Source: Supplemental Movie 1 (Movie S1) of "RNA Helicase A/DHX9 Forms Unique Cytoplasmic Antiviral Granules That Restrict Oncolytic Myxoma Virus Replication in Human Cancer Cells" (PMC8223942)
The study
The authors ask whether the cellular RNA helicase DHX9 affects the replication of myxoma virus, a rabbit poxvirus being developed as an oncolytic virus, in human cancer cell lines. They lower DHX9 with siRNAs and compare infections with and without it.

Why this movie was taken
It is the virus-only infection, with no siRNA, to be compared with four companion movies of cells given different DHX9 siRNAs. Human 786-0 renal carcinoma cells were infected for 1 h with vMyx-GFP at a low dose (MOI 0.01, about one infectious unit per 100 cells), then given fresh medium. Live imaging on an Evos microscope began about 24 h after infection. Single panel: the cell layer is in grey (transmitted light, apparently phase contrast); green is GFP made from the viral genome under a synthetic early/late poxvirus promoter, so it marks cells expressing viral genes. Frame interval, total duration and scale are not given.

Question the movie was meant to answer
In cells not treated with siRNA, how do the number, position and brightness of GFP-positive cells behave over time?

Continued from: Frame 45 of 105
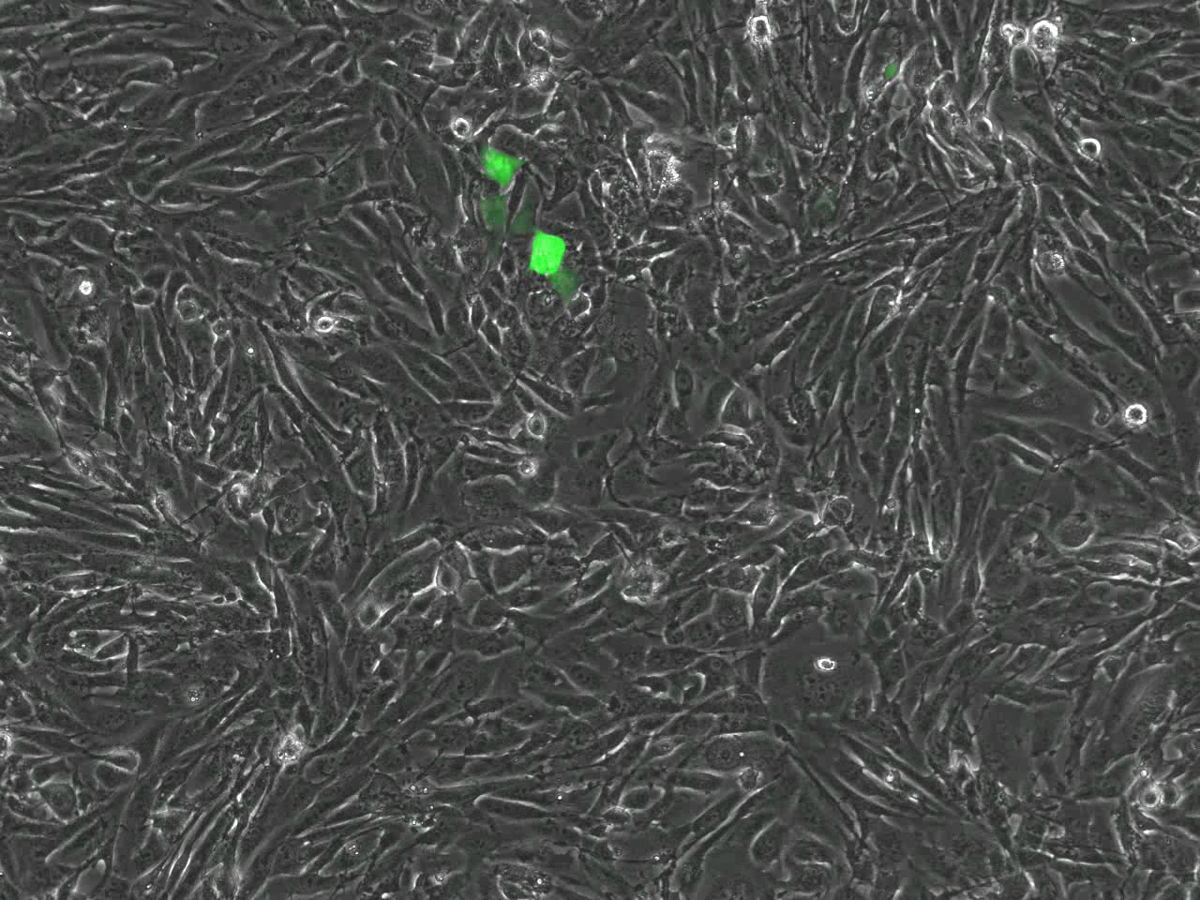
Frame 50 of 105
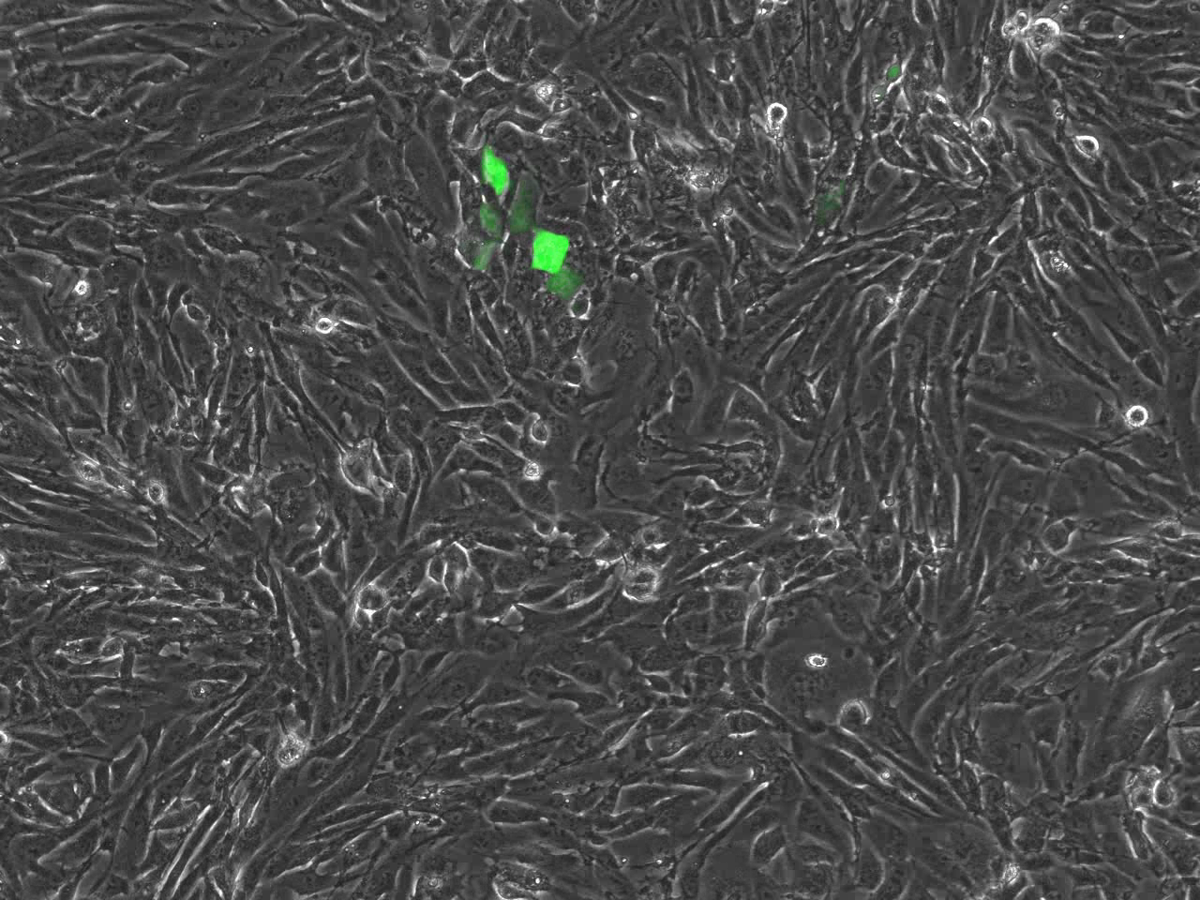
Viral gene expression continues in the five cells, and a sixth is possible. Below the second cell, where GFP formed one patch with a faint tail, the signal is now drawn into two dim bodies joined by a thin neck, the lower one at a bright phase edge. The lower body could be a further neighbour starting early expression, but the remaining connection equally fits one infected cell stretching.

The second cell draws in from a broad, ragged shape to a compact spindle as its GFP brightens. Contraction concentrates GFP already present, so the rise need not all be new synthesis, but it fits progress toward late expression. The cell in the former gap and the one beside the original cell keep dim GFP in clearer cell-shaped outlines, which strengthens the case that both are infected. The original cell remains bright and attached, with no visible lysis.

Far away, the broader patch becomes slightly clearer, making a slow separate infection more plausible. The rounded GFP-negative cell next to the cluster is no longer rounded, consistent with division or re-spreading.

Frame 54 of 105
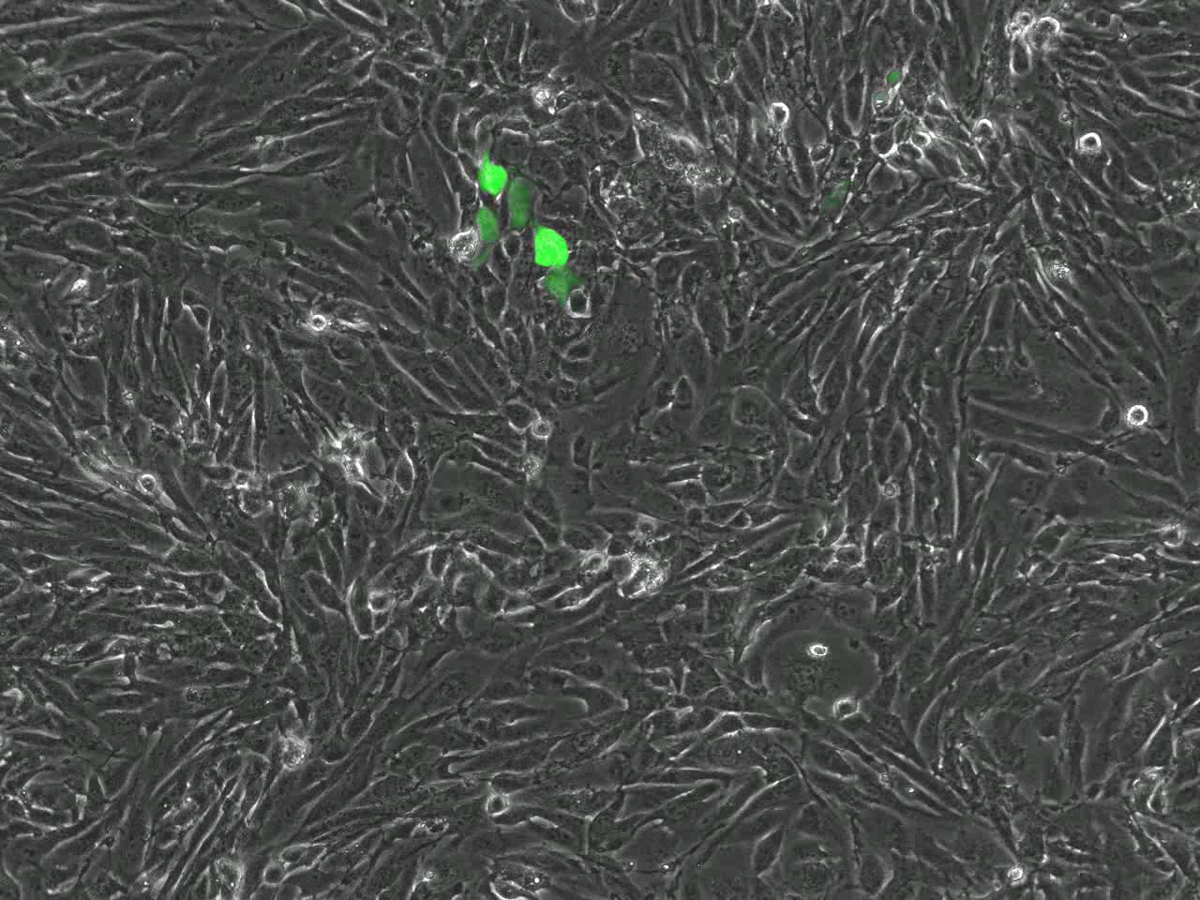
Myxoma gene expression strengthens within the existing cluster rather than reaching clearly new cells. The infected cells in the former gap and directly below the second cell become clearly brighter, and the one beside the original cell somewhat so. The gap cell's total GFP roughly doubles while its signal spreads over a larger area, so this is more than concentration by shrinkage. GFP rising in separate neighbours is what continued expression after recent local spread would produce.

The two brightest cells become rounder: the second shortens into a compact body with a pointed end, and the original loses its square corners. Both probably contract and loosen some contacts, but this may be reversible, since the original regained corners before. Neither visibly lyses.

The possible sixth cell is less certain: its GFP shrinks to a faint remnant beside a newly rounded, granular cell that appears mostly GFP-negative. That cell could be dividing or dying, and its infection status is unclear. Both distant signals hold roughly steady, without the steady rise seen in the cluster, so neither supports a growing second focus.

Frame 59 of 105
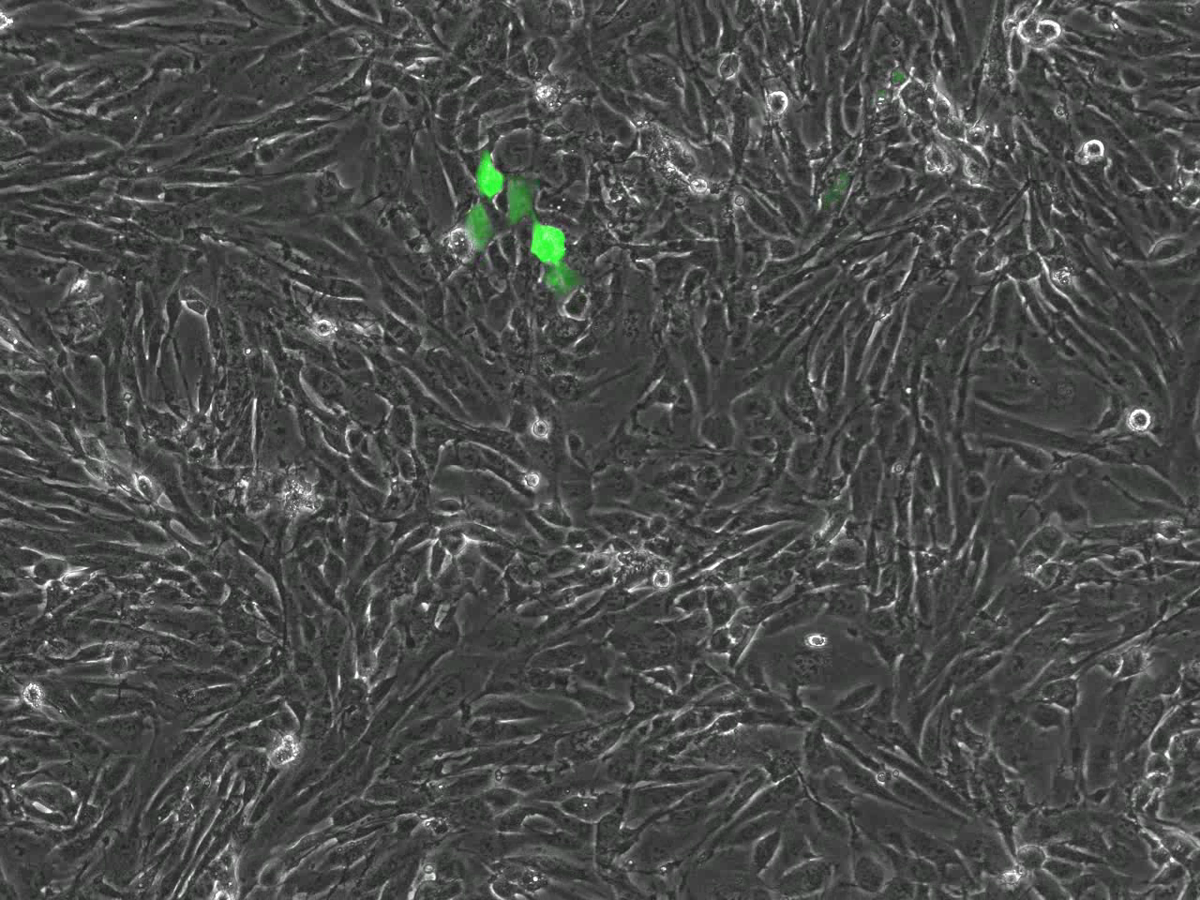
Viral gene expression holds steady in five cells, with no clear new neighbour recruited. The three more recently infected cells keep moderate GFP but do not gain clearly in total signal. That could mean their expression is rising too slowly to see in this short step, since the picture advances only once here.

The faint remnant I counted as a possible sixth cell is no longer separate: the infected cell below the second now fills a smoother, longer outline. The remnant was therefore more likely part of that cell, or a failed infection, and the count is best set at five. The granular cell next to it becomes less refractile and remains mostly GFP-negative.

The second cell stretches to a point and the original regains corners, so both still pull on attachments, supporting reversible contraction over detachment or lysis.

Far away, the broader patch becomes slightly clearer while the compact signal breaks into weak specks, which fits debris or a failing cell. Among GFP-negative cells, one granular cluster largely disperses and a few others newly round up, so the layer remains active.

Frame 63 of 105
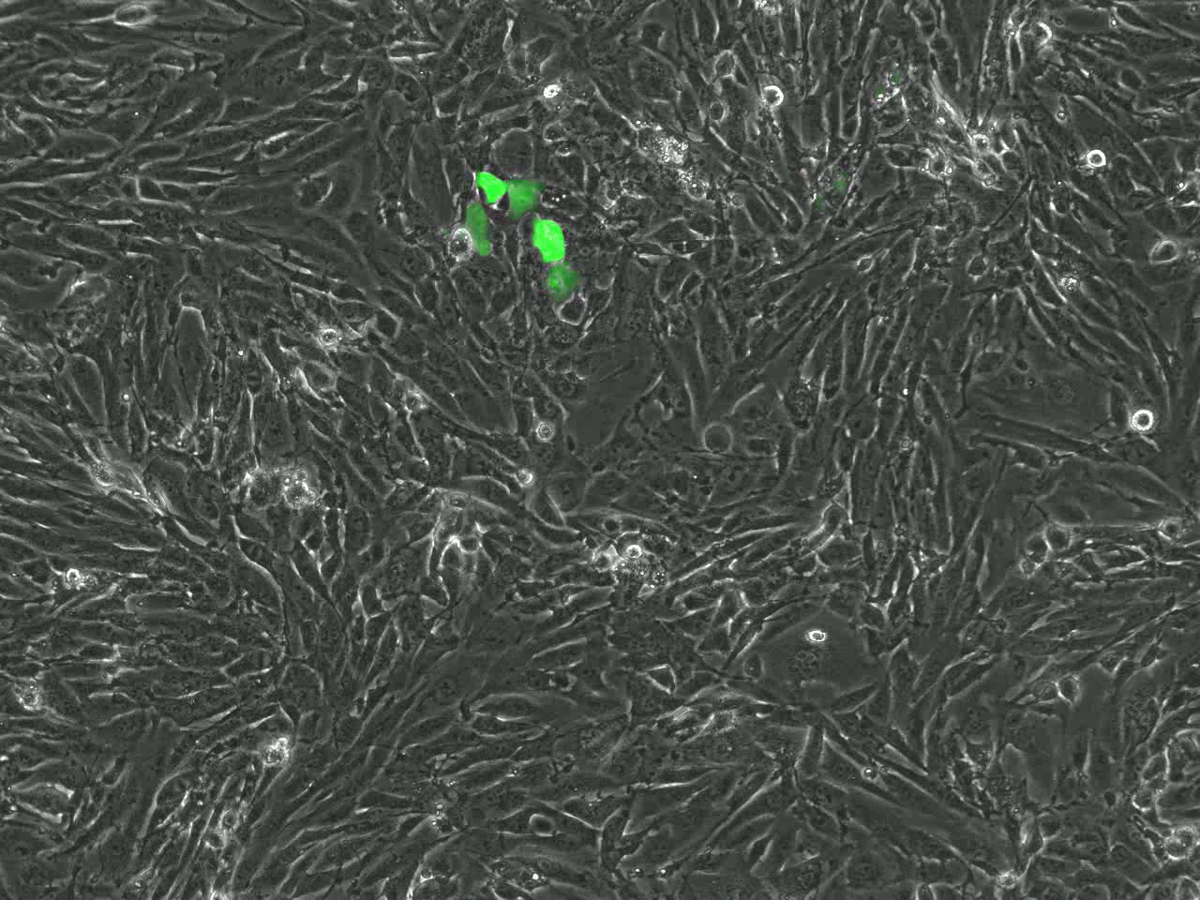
The infection stays at five cells, with viral expression probably still building in the newer ones. The cell in the former gap brightens modestly and broadens at its upper end until it meets the second cell. The cell next to the original also looks slightly brighter and more compact, while the one below the second lengthens without obvious brightening. Continued GFP synthesis fits, though compaction could contribute, and this is a single advance of the picture.

The second cell pulls in its long point and shortens into a small wedge, whereas the original elongates and smooths its corners. Both keep strong GFP, so neither has visibly lysed, and their opposite changes fit ongoing remodelling of actin and adhesion.

The granular neighbour beside the cluster rounds up again and remains mostly GFP-negative; a trace of GFP at its edge is too weak to count as infection. The broader distant patch shrinks to weak specks, again arguing against a growing second focus. Elsewhere, a GFP-negative cell becomes coarsely granular, perhaps dying independently of infection.

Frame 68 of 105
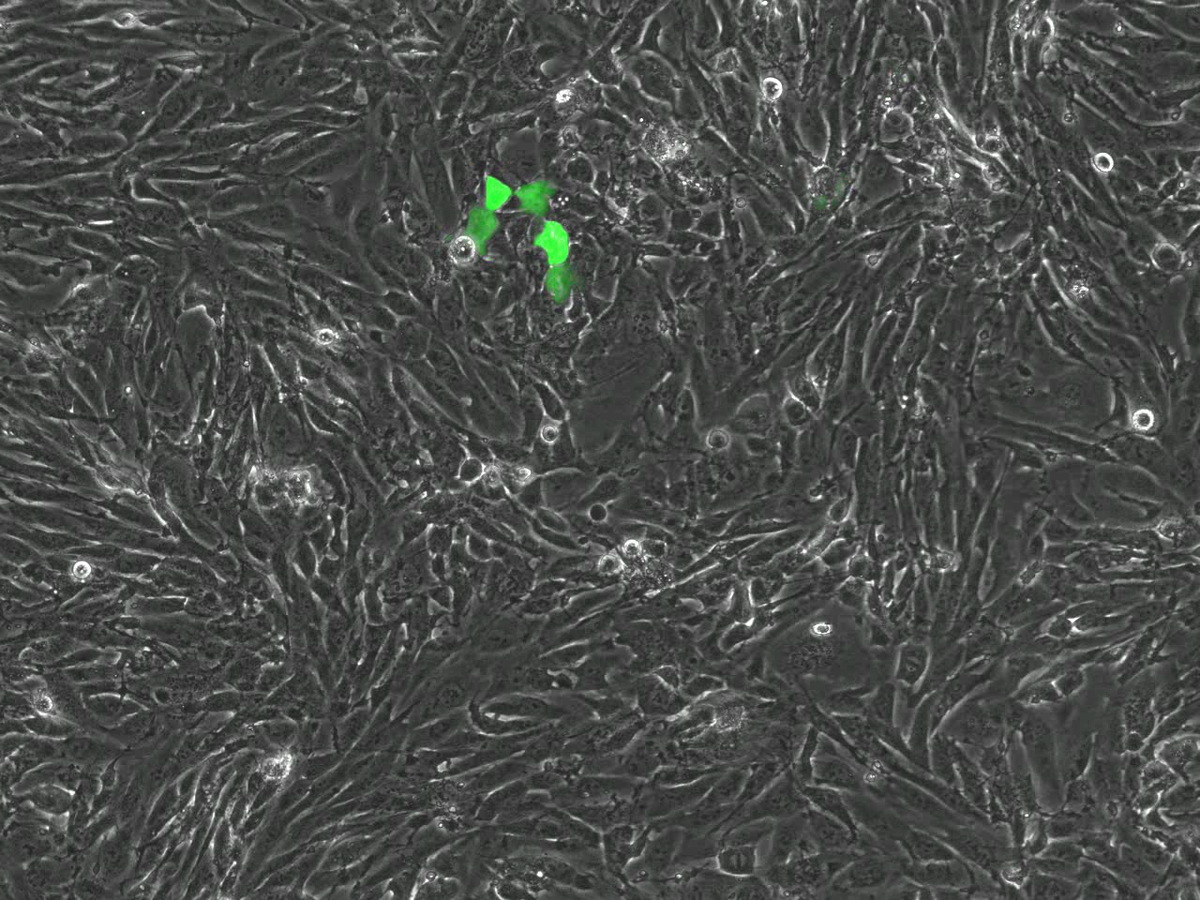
Viral gene expression continues in the same five cells and strengthens in some of the newer ones, while no further neighbour clearly becomes infected. The cell in the former gap becomes angular and brighter, and its total GFP rises by about a third without a smaller area, so this is probably new synthesis. The cell below the second also gains GFP as it becomes shorter and broader, and the one beside the original looks slightly more evenly filled.

The second cell becomes a sharp triangle, joined to the gap cell only at a narrow point, and the original becomes concave on one side, where a GFP-negative cell outline fits into the hollow. Such pointed corners and inward-curving edges suggest contraction against remaining attachments, and the retained GFP again argues against lysis.

The granular neighbour becomes a tighter, refractile sphere. A GFP trace persists at its edge, either a shed fragment or weak infection, so it could be dividing or dying. The distant specks nearly vanish, leaving one dim patch. Elsewhere, GFP-negative cells newly round up, some perhaps entering division, so the stable count does not reflect a shortage of hosts.

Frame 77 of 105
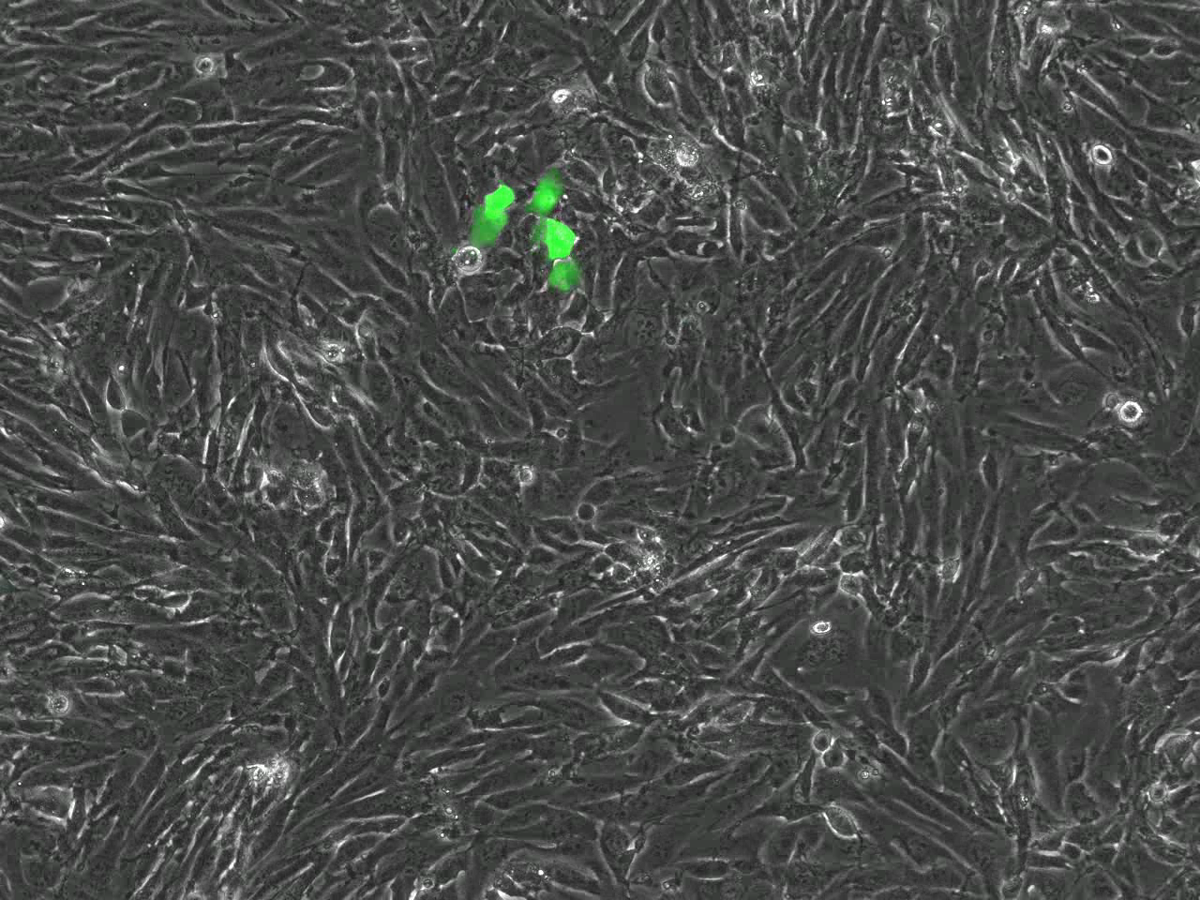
Viral gene expression continues to build in the five cells, and a sixth may be starting. A dim GFP area appears beside the original cell where a GFP-negative, cell-like outline filled its concave side; the signal is barely detectable at first and then about half as bright as the original. That would fit early expression in this neighbour, although the original spreading a thin extension into the same place is not excluded. GFP also rises in the gap cell, whose total signal grows by about a third without shrinkage, and in the cell below the second; the cell beside the original brightens clearly. These fit newer infections moving toward late expression.

The gap cell gives up its narrow contact with the second cell and lengthens away from it, while the second loses its triangular points. This is probably continued remodelling of actin and adhesion; no established cell loses its GFP, so none visibly lyses.

The granular neighbour remains a sphere with the same small GFP trace at its edge, making death somewhat likelier than division. The distant GFP briefly forms a compact patch, then nearly disappears, so no second focus is established. Elsewhere, several GFP-negative cells flatten and a new rounded pair appears, consistent with division.

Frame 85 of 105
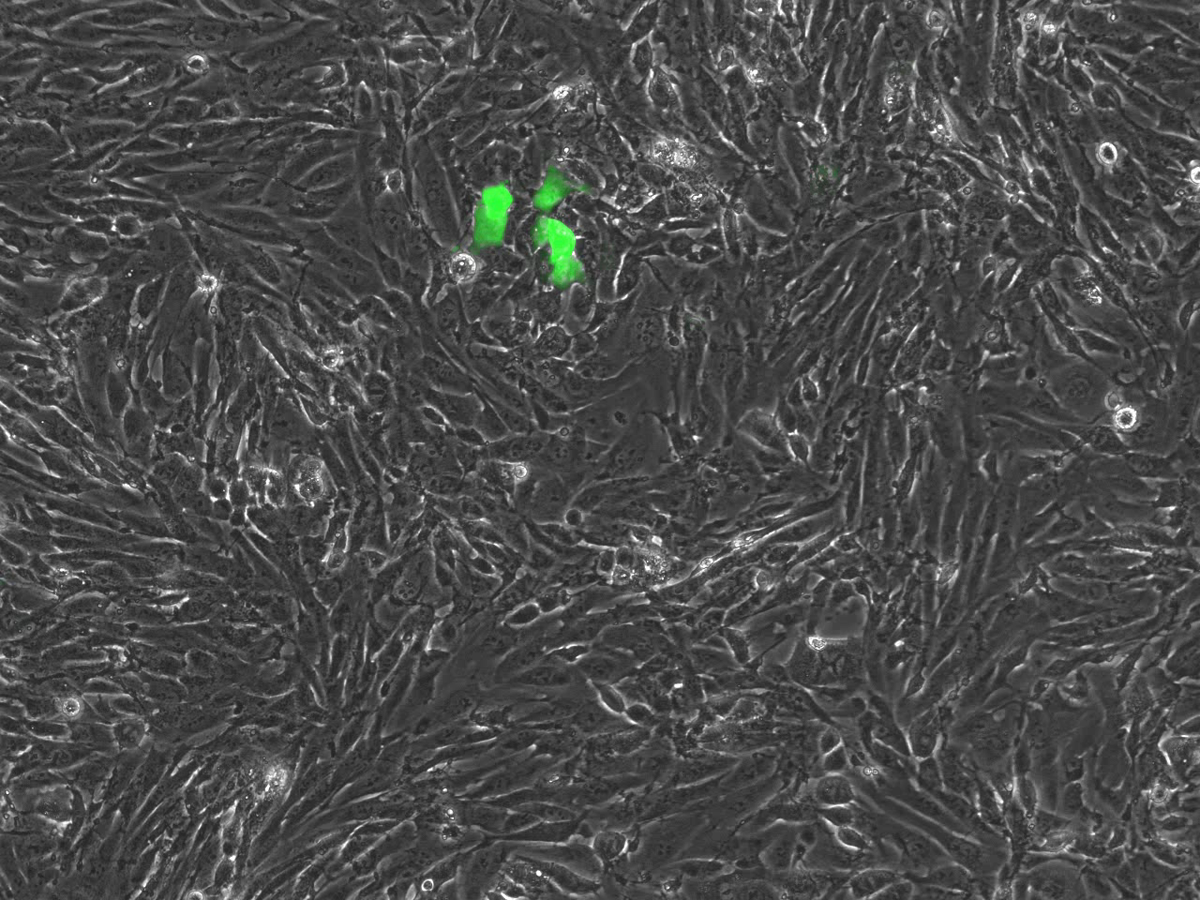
Viral gene expression strengthens in part of the existing focus. The cell below the second brightens until the two look like one block, and the cell beside the original does much the same with its partner. Newer infections approaching the signal of the first two cells would fit progress toward late expression. Fusion is possible, but close contact and saturated GFP would hide a boundary equally well.

The possible sixth cell, the dim lobe in the hollow of the original cell, becomes slightly brighter. It still touches the original, so an extension of that cell and a newly infected neighbour remain equally open, and I keep the count at five.

The gap cell does not brighten further and extends a thin, dim arm away from the second cell. This is probably its own process, though it could be a neighbour starting expression. GFP persists in every infected cell, so lysis is still not visible.

The granular neighbour remains a sphere with only a trace of GFP at its edge, which continues to favour death over division. The distant patch reappears as weak specks, so it was not lost for good but still shows no sustained growth. A GFP-negative rounded pair flattens back into the layer, consistent with completed division.

